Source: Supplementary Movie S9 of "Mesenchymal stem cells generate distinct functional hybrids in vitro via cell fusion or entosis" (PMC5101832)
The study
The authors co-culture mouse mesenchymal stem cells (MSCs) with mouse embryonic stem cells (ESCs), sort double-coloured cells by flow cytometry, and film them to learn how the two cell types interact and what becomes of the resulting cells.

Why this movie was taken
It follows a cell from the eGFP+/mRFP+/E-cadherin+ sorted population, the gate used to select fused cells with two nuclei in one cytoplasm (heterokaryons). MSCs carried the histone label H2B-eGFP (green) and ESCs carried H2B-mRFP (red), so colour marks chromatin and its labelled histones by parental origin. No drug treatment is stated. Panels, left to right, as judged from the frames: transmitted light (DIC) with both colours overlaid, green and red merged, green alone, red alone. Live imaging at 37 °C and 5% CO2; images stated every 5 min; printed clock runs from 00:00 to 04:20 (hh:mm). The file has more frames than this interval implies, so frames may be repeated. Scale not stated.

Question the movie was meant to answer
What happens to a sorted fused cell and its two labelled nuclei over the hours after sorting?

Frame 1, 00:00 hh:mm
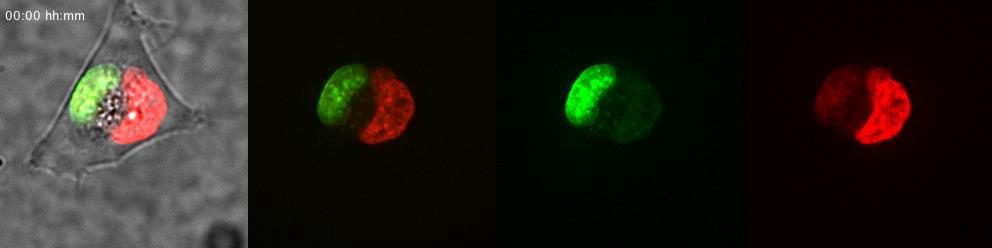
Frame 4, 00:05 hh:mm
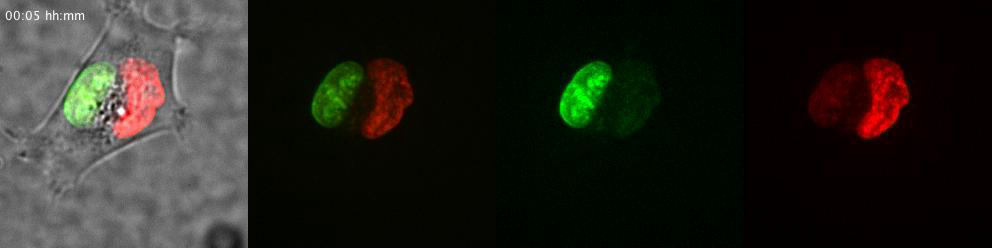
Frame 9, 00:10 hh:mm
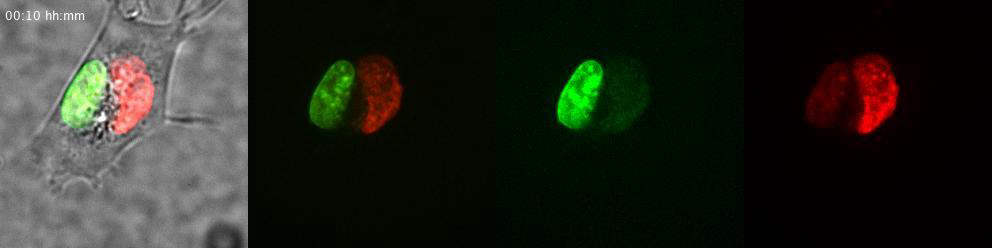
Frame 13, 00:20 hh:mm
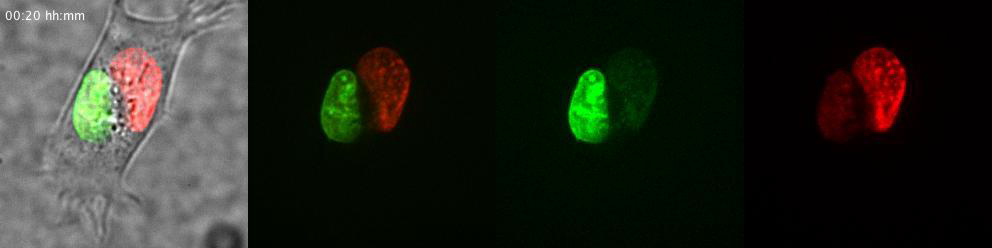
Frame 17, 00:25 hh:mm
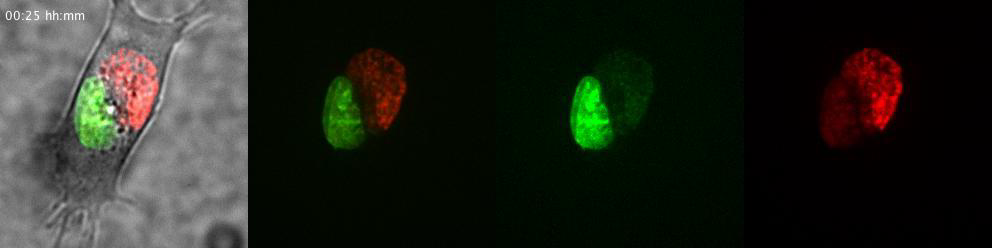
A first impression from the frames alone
The ESC-derived nucleus selectively loses its own H2B-mRFP while its acquired H2B-eGFP holds up better. H2B-mRFP starts far brighter in the ESC-derived nucleus and becomes nearly equal in the two nuclei by about frames 99-113. The weak H2B-eGFP in the same ESC-derived nucleus fades much less, and the MSC-derived nucleus keeps most of its H2B-mRFP. Equal bleaching or a shared focus change would not produce this. It also argues that the H2B-eGFP in the ESC-derived nucleus is not bleed-through from mRFP, since it does not fall in step. Chromatin-bound H2B normally exchanges slowly, so the change over hours is notable. Fast turnover in open ESC chromatin, silencing of the ESC transgene, or replacement by histones made under MSC control could explain it; all are inferred. Tilt contributes late, and a slow rise in cytoplasmic or thick-cell background could mask losses.

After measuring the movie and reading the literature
Red histone label fades faster than green
In this one fused cell, the red histone label of the embryonic-derived nucleus faded until it matched the other nucleus, but the evening-out recurred in only one of three comparable films and fits ordinary fading of the red dye.

The tests that would settle this, a low-dose control, a colour swap and a translation block, do not exist here, and two of the three other measurable heterokaryons do not show the convergence.

In S9 itself the observation holds. The ESC nucleus loses three quarters of its mean H2B-mRFP (149 to 36) while the other three signals fall by a quarter to a third; the ESC/MSC red ratio goes from 2.7 to 0.87 and ESC red/green from 6.4 to 2.1. Saturation is negligible. Focus and tilt act on both colours of the same pixels, and red/green is still about 2 when the nucleus is sharp at frame 127. The acquired eGFP is less stable than claimed: 44% remains after local background correction.

What repeats is narrower. Red is lost faster than green in the ESC nucleus in 3 of 3 other measurable heterokaryons, S1, S2 and S10. Red converges between nuclei in 1 of 3. In S2, red/green falls by about 36% in both nuclei and the ESC/MSC ratio shows no decline, which is what a shared loss of mRFP signal predicts; in S10 it holds near 3-4 until the cell rounds. An unfused ESC in S8 also halves its red while its host's eGFP falls by a quarter. Total red in S9 drops to 22% against 44% for green, so red is lost more than moved. Bleaching is the plain cause, but it is inferred; S10's unfused red neighbours do not visibly fade, a weak but contrary sign.

Why the MSC red holds in S9 is unresolved. In S1 it is real histone: it more than doubles, while a saturated green neighbour shows no red, and a loss-plus-import model far outperforms bleed-through. In S9 MSC red stays at 0.30 of green, and loss plus bleed-through fits as well as loss plus import. Green in the S9 ESC nucleus is mostly real, since unfused red neighbours show essentially none, although one small red debris object did.

The reader's choice of special ESC turnover, silencing or MSC-controlled replacement is not needed. The argument that equal bleaching cannot explain S9 is sound for bleaching alone, but not once import or bleed-through is added. The paper reports two-way exchange, without time courses or bleaching controls. Inter-nuclear histone exchange and H2B exchange in ESC chromatin are known. The result is largely ordinary.

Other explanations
1. mRFP bleaching plus eGFP bleed-through in the S9 MSC nucleus (about 30%). For: flat MSC red/green; red minus 0.285 x green nearly abolishes that nucleus; fit equal to import. Against: no bleed-through in the saturated S1 neighbour, 0.05 in S8, though settings may differ; fine-texture slope 0.2 is below the mean ratio 0.3. The late green blob does not decide (merged ratio 0.21-0.52).
2. Selective eviction or fast turnover of ESC-chromatin H2B as main cause (about 6%). For: ESC/MSC red ratio, immune to a shared bleaching rate, falls in S9 and S1; H2B exchange in ESC chromatin is known (PMC10293259). Against: no convergence in S2 or S10; an unfused ESC loses red too; red is lost, not redistributed.
3. ESC transgene silencing (under 5%, not separately testable). Against: S1 MSC red keeps rising for hours.
4. Focus, tilt or rounding as main cause (under 5%; adds to absolute falls). Against: same-pixel red/green still falls threefold and stays low at frame 127.
5. mRFP bleed-through as the source of ESC green: against, unfused red neighbours in S9 give green/red -0.10 to 0.02. Small red debris at frames 126-127 gave 0.13-0.23, an unidentified object that may hold both labels. The reader's conclusion that ESC green is real is mostly supported.

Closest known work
Nearest opened: PMC5101832 (source): same cells, two-way H2B exchange as stills and movies. What is left as new is only the time course: faster red loss, and convergence in two cells (S9, S1).
PMC6095493 (opened by passages): histone H1-GFP/H1-RFP exchange between nuclei of an Aspergillus heterokaryon, citing classic H1/H5 transfer between human and avian nuclei. Same process; differs in histone and organism.
PMC10293259 (opened by passages): H2B exchange mapped in mouse ESC chromatin; same chromatin, no heterokaryon.
PMC4502450 (opened by passages): says red proteins generally bleach more than green, and that mRFP outlasts mCherry; fungal cells.
PMC12148025 (opened by passages): EGFP and red-protein bleaching; no mRFP1 value in the passages returned.
PMC3605571 (abstract only): ESC fusion reprogramming; no labelled-histone kinetics in the abstract.

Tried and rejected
Late green blob as a bleed-through calibrator: saturated, inconsistent ratio. Texture correlation inside the MSC nucleus: expected for bleed-through and real chromatin alike. Model fitting on S9: cannot separate import from bleed-through. My first reading that S2 was uninformative: wrong, the merged panel is mostly unsaturated and shows no convergence. S11 as replicate: focus and division. S10 neighbours as bleaching controls: cells move and change. Early saturation as the cause: rejected. No mRFP1 against EGFP half-life found in the passages read.

